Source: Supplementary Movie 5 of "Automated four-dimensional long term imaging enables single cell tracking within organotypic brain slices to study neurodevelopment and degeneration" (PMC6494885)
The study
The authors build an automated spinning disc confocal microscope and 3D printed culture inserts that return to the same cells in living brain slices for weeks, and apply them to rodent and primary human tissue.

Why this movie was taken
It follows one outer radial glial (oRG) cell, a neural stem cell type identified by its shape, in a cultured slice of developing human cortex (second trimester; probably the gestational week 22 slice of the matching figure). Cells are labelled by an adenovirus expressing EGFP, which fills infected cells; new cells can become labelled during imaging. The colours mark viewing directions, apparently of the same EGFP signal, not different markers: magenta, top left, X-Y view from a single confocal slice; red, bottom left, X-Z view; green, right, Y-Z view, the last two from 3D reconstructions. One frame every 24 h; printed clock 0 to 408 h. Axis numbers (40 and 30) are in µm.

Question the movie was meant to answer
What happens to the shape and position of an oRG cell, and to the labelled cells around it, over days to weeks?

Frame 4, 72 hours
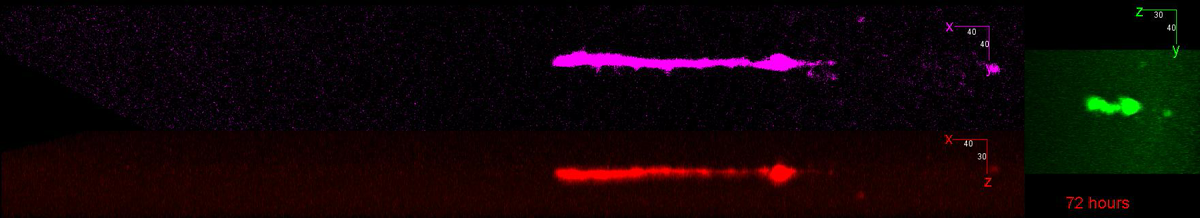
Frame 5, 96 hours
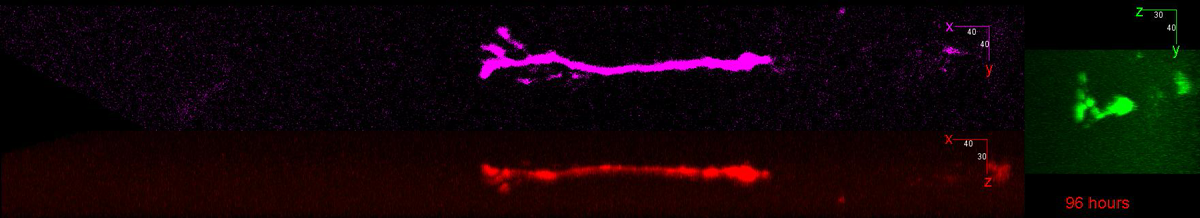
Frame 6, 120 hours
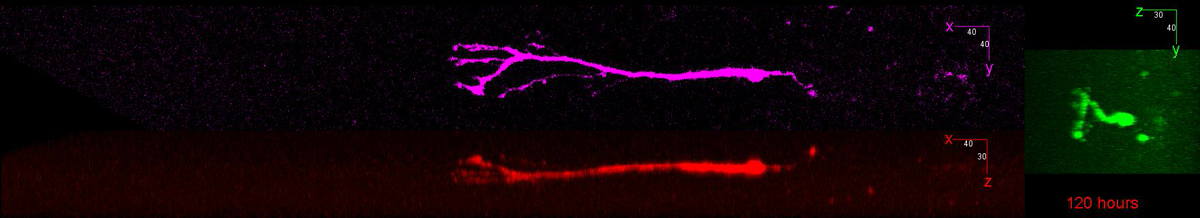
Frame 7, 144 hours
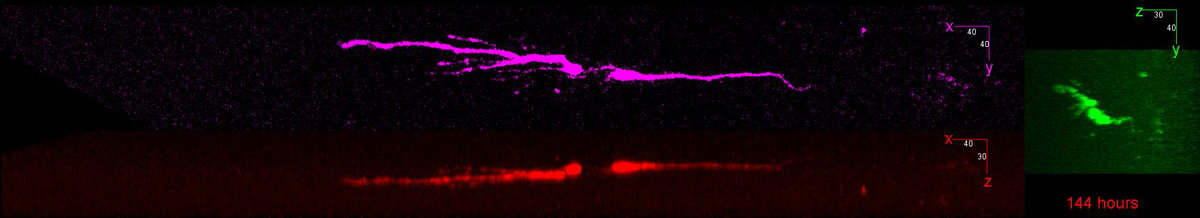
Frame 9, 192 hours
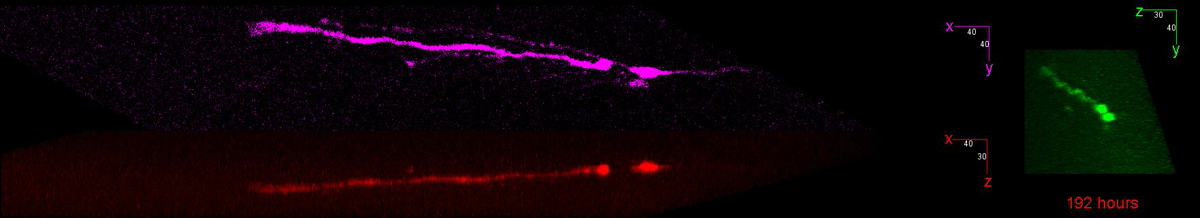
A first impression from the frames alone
Somal body relocates through a process whose rear end stays put, stopping near the base of the branched leading end and leaving two facing bodies. Seen: at 120 h one spindle soma sits near the rear of the thick process. At 144 h only thin process remains there, and two bodies lie about 140-200 µm forward, blunt ends facing. The front body lies just behind where the branch spray arose at 120 h. The small kink in the rear process stays at nearly the same place at 120, 144 and 168 h, so the rear process was not dragged along. Known: mitotic somal translocation moves an oRG soma along its own process before division, and neurons with branched leading processes can bring the nucleus toward the branch point. Inference: the soma travelled inside an anchored process and may have divided near a branch node. Such a node could act as a stop signal or site of microtubule convergence. The distance is long for one jump, and the background does not describe a link to branch position.

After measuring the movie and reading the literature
Stem-cell body slides within fixed fibre, likely divides
In one human brain stem cell, the single body seen on one day is replaced the next day by two bodies roughly 135 and 185 µm further along its own fibre, while the thin tail and forward fork stay put to within about 10 µm; this fits the 'jump and divide' behaviour the authors report, and nothing shows that the fork stops the cell.

What could not be tested comes first. With one frame per day and no nuclear label, this movie cannot show a mitosis, the path of the nucleus, or where the cell stopped. And the one comparable event elsewhere speaks against a stop at the branch base.

An outer radial glial (oRG) cell, a neural stem cell of human cortex, can throw its body along its own fibre and then divide. The question was whether this cell does so inside an anchored fibre, and whether a fork tells the body where to stop.

In this one cell the event is real. At 120 h one soma sits at the rear of a thick shaft. At 144 h only thin process remains there, and two bodies lie forward. A speck shows that the field shifted 7-9 pixels. After correction the bodies lie about 185 and 135 µm ahead, while the tail's kink is at 796, 790 and 797 px. Independent matching leaves residuals of up to 7 px for the kink and 10 px for the fork, so 'stays put' means within about 10 µm. Both bodies lie in the old shaft: 79% of later pixels fall on it, against 36% or less when shifted by 8 px or more. A gap opens where the shaft was continuous, in the slice and in the X-Z projection, though thin strands still cross it.

The simplest reading is translocation through the shaft, then division, one daughter taking the branched front and one the tail. The division is inferred. A newly labelled neighbour or a neuron-like migrating cell remains possible; saturation weakens the signal test.

The branch claim gains no support. The front body is 67 µm behind the main fork, and about a quarter of positions behind that fork are as close. The bodies already drift back slightly by 168 h, so a daily frame need not show the stopping place. In Movie 4, one similar event leaves one body in place and puts the other just past a fork, inside a branch; its lineage is unproven.

The source paper describes somal movement along the fibre, a cleavage plane, apparent division and return, and Fig. 5e labels these two bodies as oRG and daughter. Later work on human tissue finds jumps into the thick dominant process with a thin one opposite, so a thin tail left behind is expected. What remains is a measurement of tail and fork in one cell and an untested idea about forks. Ten-minute imaging with a nuclear label, in many branched cells, would decide it.

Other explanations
1. Neuron-like nucleokinesis in a branched cell that is not an oRG, plus a second cell: about 12%. For: branched advancing front at 96-120 h; identity by shape only; the Movie 4 body ends inside a branch. Against: two bodies with a new gap inside one former shaft, later rearward drift and long stable fibres.
2. The rear (or front) body is a newly labelled neighbour or a cell migrating on the fibre: about 10%. For: adenoviral labelling continues and a cell does migrate on this fibre later (Fig. 5e). Against: both bodies lie in the old shaft, the rear one is continuous with the old tail, and total signal does not rise (partly saturated).
3. Breakage or beading of a dying process: about 2%. Against: both bodies persist, and the front tip keeps growing to 168 h.
4. Drift, splice or slice sampling: about 1%. Against: speck-corrected tail and fork move 10 px or less while the bodies move 125-172 px; the X-Z projection shows the same two bodies.

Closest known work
NEAREST: PMC6494885 (opened), same cell and event, read as MST-like movement and division. Left over here: the measured near-fixity of tail and fork, in 1 cell, and the untested branch idea.
PMC11098750 (opened): live human fetal slices; bipolar bRG have a thick major and thin minor process, and MST occurs in the dominant thick one. This makes a thin process left behind expected. No branch-point link in the passages read.
PMC7467727 (opened): human oRG 'jump and divide', jump distance reduced by mTOR inhibition; dissociated cells.
PMC6710321 (opened): review; MST seems to depend on myosin II and ROCK, occurs independently of centrosome movement, and the upper cell keeps the basal process. This does not favour the first reader's microtubule-convergence idea.
PMC5290330 (opened): human RG keep the basal fibre through mitosis; one daughter retains it.
PMC13652802 (opened): human bRG include cells with bifurcated processes; morphology, not stopping.
PMC7642122 (opened): mouse interneurons with branching leading processes; mean body step about 15 µm.
PMC9237216 (opened): review citing MST.
PMC4127493 (Ostrem 2014): tried, not in the open collection.

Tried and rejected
Drift as the cause: rejected, though residual shifts of up to 7 px (kink) and 10 px (fork) remain, and only one speck was used.
Tail-end position across thresholds: stable at 25-40, not at 60-80, so the end is less secure than the kink.
Newly labelled neighbour: disfavoured by shaft overlap and by total signal; limited by saturation.
Branch-stop rule: not distinctive against all shaft positions, and contradicted by the Movie 4 event.
Movie 4: the first look found no clear pair; a closer crop found one event. No rate can be given.
Literature on division or stopping at a branch point: nothing relevant; titles and abstracts only, so weak evidence of absence.

